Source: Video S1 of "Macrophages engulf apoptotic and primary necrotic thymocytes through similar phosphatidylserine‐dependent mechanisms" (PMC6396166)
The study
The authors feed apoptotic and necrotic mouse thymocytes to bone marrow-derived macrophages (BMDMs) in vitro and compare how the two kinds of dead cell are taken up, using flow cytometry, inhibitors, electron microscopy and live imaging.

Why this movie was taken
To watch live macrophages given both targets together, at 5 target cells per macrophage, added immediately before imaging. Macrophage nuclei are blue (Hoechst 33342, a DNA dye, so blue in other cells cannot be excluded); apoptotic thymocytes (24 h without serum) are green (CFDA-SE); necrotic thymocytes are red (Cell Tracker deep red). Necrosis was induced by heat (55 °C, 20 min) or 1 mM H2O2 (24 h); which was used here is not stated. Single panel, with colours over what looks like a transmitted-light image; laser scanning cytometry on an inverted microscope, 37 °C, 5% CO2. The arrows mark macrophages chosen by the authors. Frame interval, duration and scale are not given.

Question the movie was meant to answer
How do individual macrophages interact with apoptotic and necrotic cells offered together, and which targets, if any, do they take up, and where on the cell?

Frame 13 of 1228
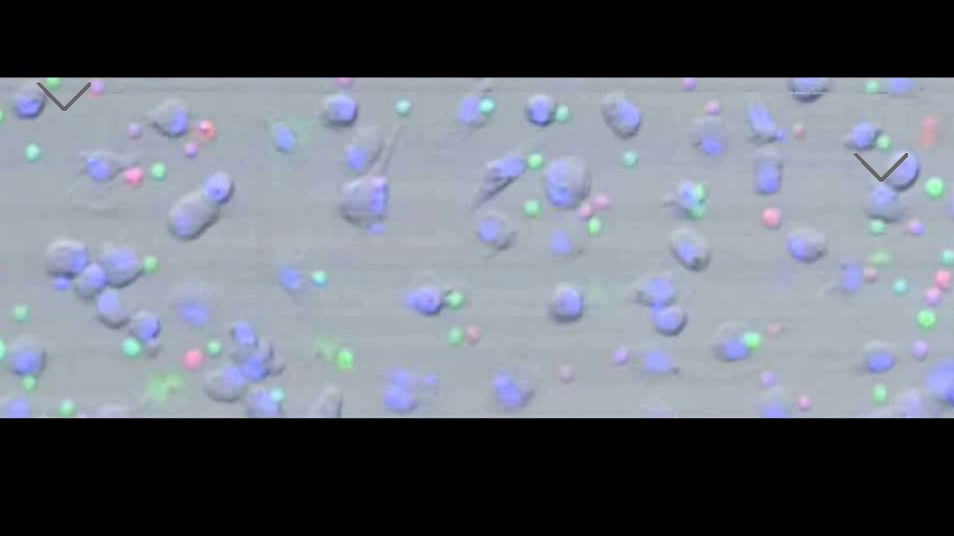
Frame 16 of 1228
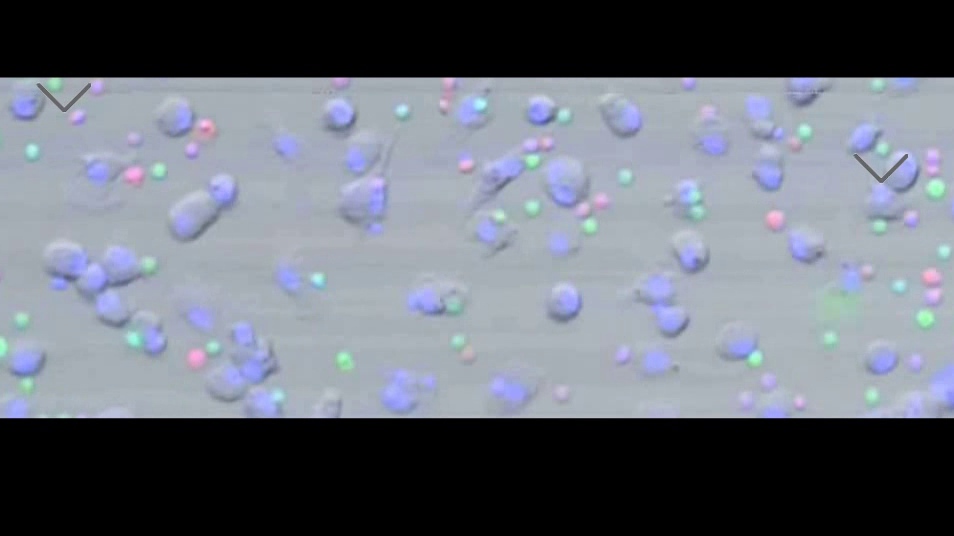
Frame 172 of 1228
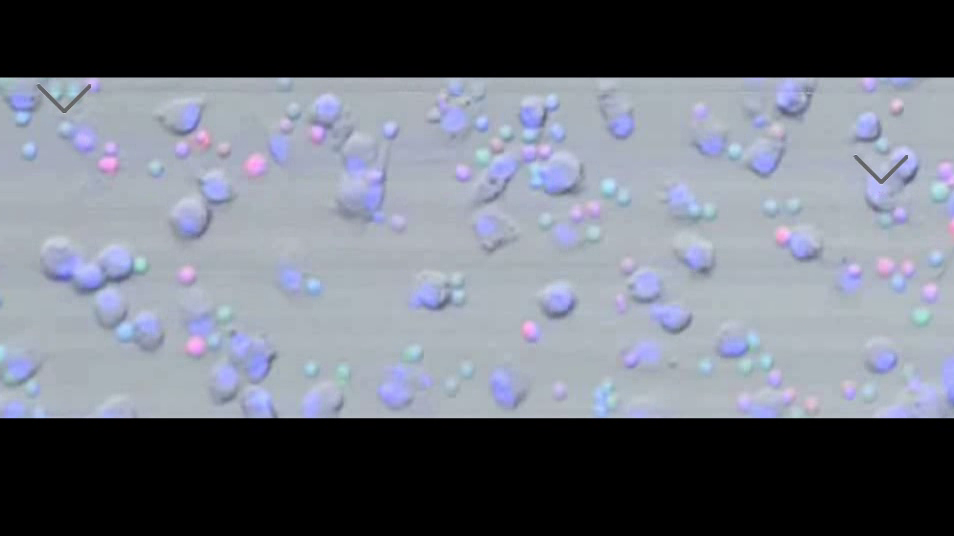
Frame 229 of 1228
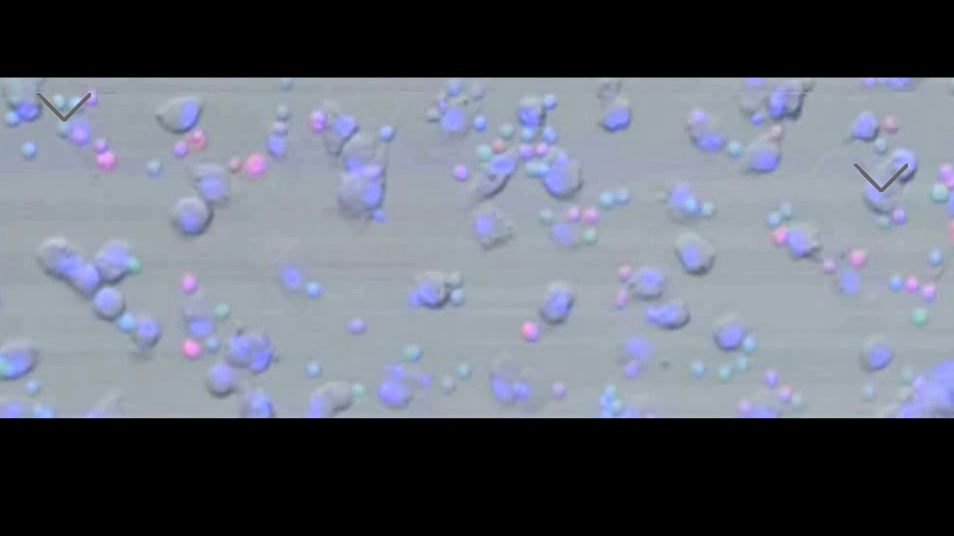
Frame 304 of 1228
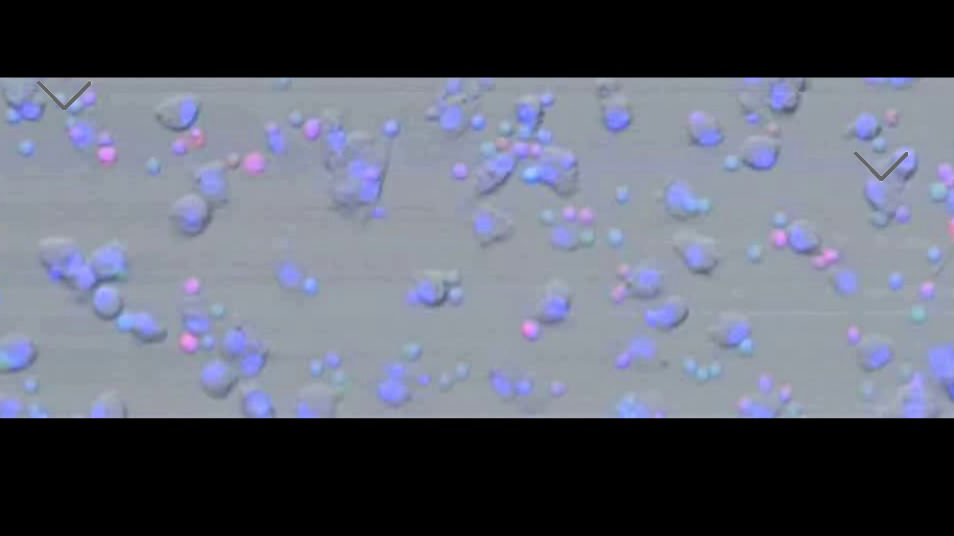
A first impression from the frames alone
Necrotic targets appear to pass from one macrophage to its neighbour. Seen: a small necrotic-looking target slides off the flat macrophage's nuclear region toward the neighbour. A brighter Deep Red-labelled cell leaves a thymocyte group, crosses the same nuclear region by about 246 and joins the first at the neighbour's edge by 304. Two targets follow nearly the same route while nearby thymocytes barely move, and the neighbour has a faint thin process pointing along it. Inference: surface transport or retraction of a shared process hands targets between phagocytes, or the two cells compete for them. Established: adherent processes retract by actomyosin and can drag bound particles.

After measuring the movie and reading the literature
One macrophage may reel in targets beside its neighbour
At one place in one movie two dead cells slid past one macrophage and stopped against the next, possibly pulled by a thin arm of the second cell, but the arm failed a measured test, the first cell was never shown to hold them, and neither was visibly eaten.

The claim rests on one site, and its key test came out against it. The proposed thin process between the two macrophages was not detected above background, although the same test found a visible thin line nearby; an earlier version also failed.

Macrophages bind more dead cells than they swallow, and a loosely bound corpse might be lost to a neighbour. The first reader proposed this for two necrotic thymocytes near a flat macrophage and a rounded one.

The movement is real. The movie has about 98 true time points, and the event covers about 11. Target A lies beside the flat cell's nucleus for about a dozen time points, then slides some 35 pixels to the rounded neighbour's edge and stops. Target B leaves a small group at about frame 190, follows nearly the same line and stops against A. They made the two largest net moves of 30 tracked red targets, and B the largest of 71 objects of all colours. The flat cell's nucleus and a dark spot stay in place, so this is not image drift.

The contrast with still neighbours is overstated. A third target left the same group and travelled faster, down and left. Early in the movie 10 of 61 objects moved more than 20 pixels.

I still favour capture by the rounded macrophage, at 45%, because A starts late, moves straight and stops, and B repeats the path. By eye a faint line precedes A's move and the cell's corner is later drawn out. Free rolling until caught is close behind at 33%. The cause is untested.

'Pass from one macrophage to its neighbour' says more than the pixels show. No cup is seen on the flat cell, and B came from a group of thymocytes. The pair is nearest the neighbour for a time, but at frame 607 and at the end it is equally far from both nuclei, and neither target is clearly engulfed. Among 29 red targets near macrophages, three were flagged as changing cell; one is B, and two were rejected by eye.

The passages found in the source paper use the movie for shared uptake sites only, and its competition is between target types. Figs 5 and S1 show long processes, not transfer. Video S2 cannot test it. Wrestling and lateral passing of dying cells are known between glia, as is capture by retracting filopodia. What is left is one ambiguous instance of known behaviour in a new setting; a membrane label and fast z-stacks would decide.

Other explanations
1. Loose thymocytes rolling or drifting until they stick at the neighbour (about 0.33). For: C leaves the same group faster; 10 of 61 objects moved over 20 px in frames 1-157; B had already moved left before frame 60; the process is not detected. Against: loose movers go various ways, mostly down, and do not share this line; A was nearly still for long first.

2. Movement on, or retraction of, the flat macrophage's own thin edge (about 0.17). For: both targets pass over or close to its nucleus; the nucleus later moves the same way and ends 25 px from B. Against: the nucleus stays put in 157-343.

3. True hand-over of a target held by the flat cell (about 0.04). Against: no cup or engulfment by the first cell, no uptake by the second, 0 other clear cases among the red targets checked.

4. Drift, focus or splicing artefact (about 0.01). Against: field jitter about 3 px over the window, landmarks still, regular frame changes.

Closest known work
Nearest, opened: PMC10820749 (passages), live zebrafish retina: Müller glia pass dying cells to microglia, wrestle over one target and pass cargo sideways. Same: a dead cell moves from one phagocyte's reach to another's. Differs: glia in tissue, labelled, with contact and cups seen.

PMC6032007 (passages opened): IpLITR 1.1b-expressing RBL-2H3 cells extend processes that retract after touching beads and hold them at the surface, often without engulfment; the introduction reviews this in macrophages. Differs: beads, engineered cells, no second phagocyte.

PMC6746390 (passages opened): neutrophil-to-macrophage shuttling of phagocytosed conidia by tethered contact. Differs: cargo already inside the donor.

Abstract only: PMC3791455, macrophage filopodia and lamellipodia lift off surface-bound bacteria; PMC6427835, microglial filopodia and lamellipodia retract with myelin debris.

Left as new: only the setting (necrotic thymocytes, two cultured bone marrow macrophages), at one site, mechanism untested.

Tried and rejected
- Process contrast before and after, against bare boxes: not detected. Repeated with jitter correction and a visible thin line as positive control: control at 1-4%, gap at 6.5-16%, not detected at 5%.
- Darkness in the gap by columns: near background before about 208, then dominated by A.
- Count of changes of nearest nucleus: 3 of 29 red targets flagged, 2 rejected by eye. The nucleus tracker is crude: in a check it also marks thymocytes as nuclei late in the movie.
- Video S2 as a replicate: one central macrophage, no hand-over visible.
- A straight mover at frames 307-481 is a thymocyte settling beside another, no transfer.
- A target drawn about 25 px with its own macrophage (frames 1-157) supports process drag as possible, but the cell body moved too and no second macrophage was involved.

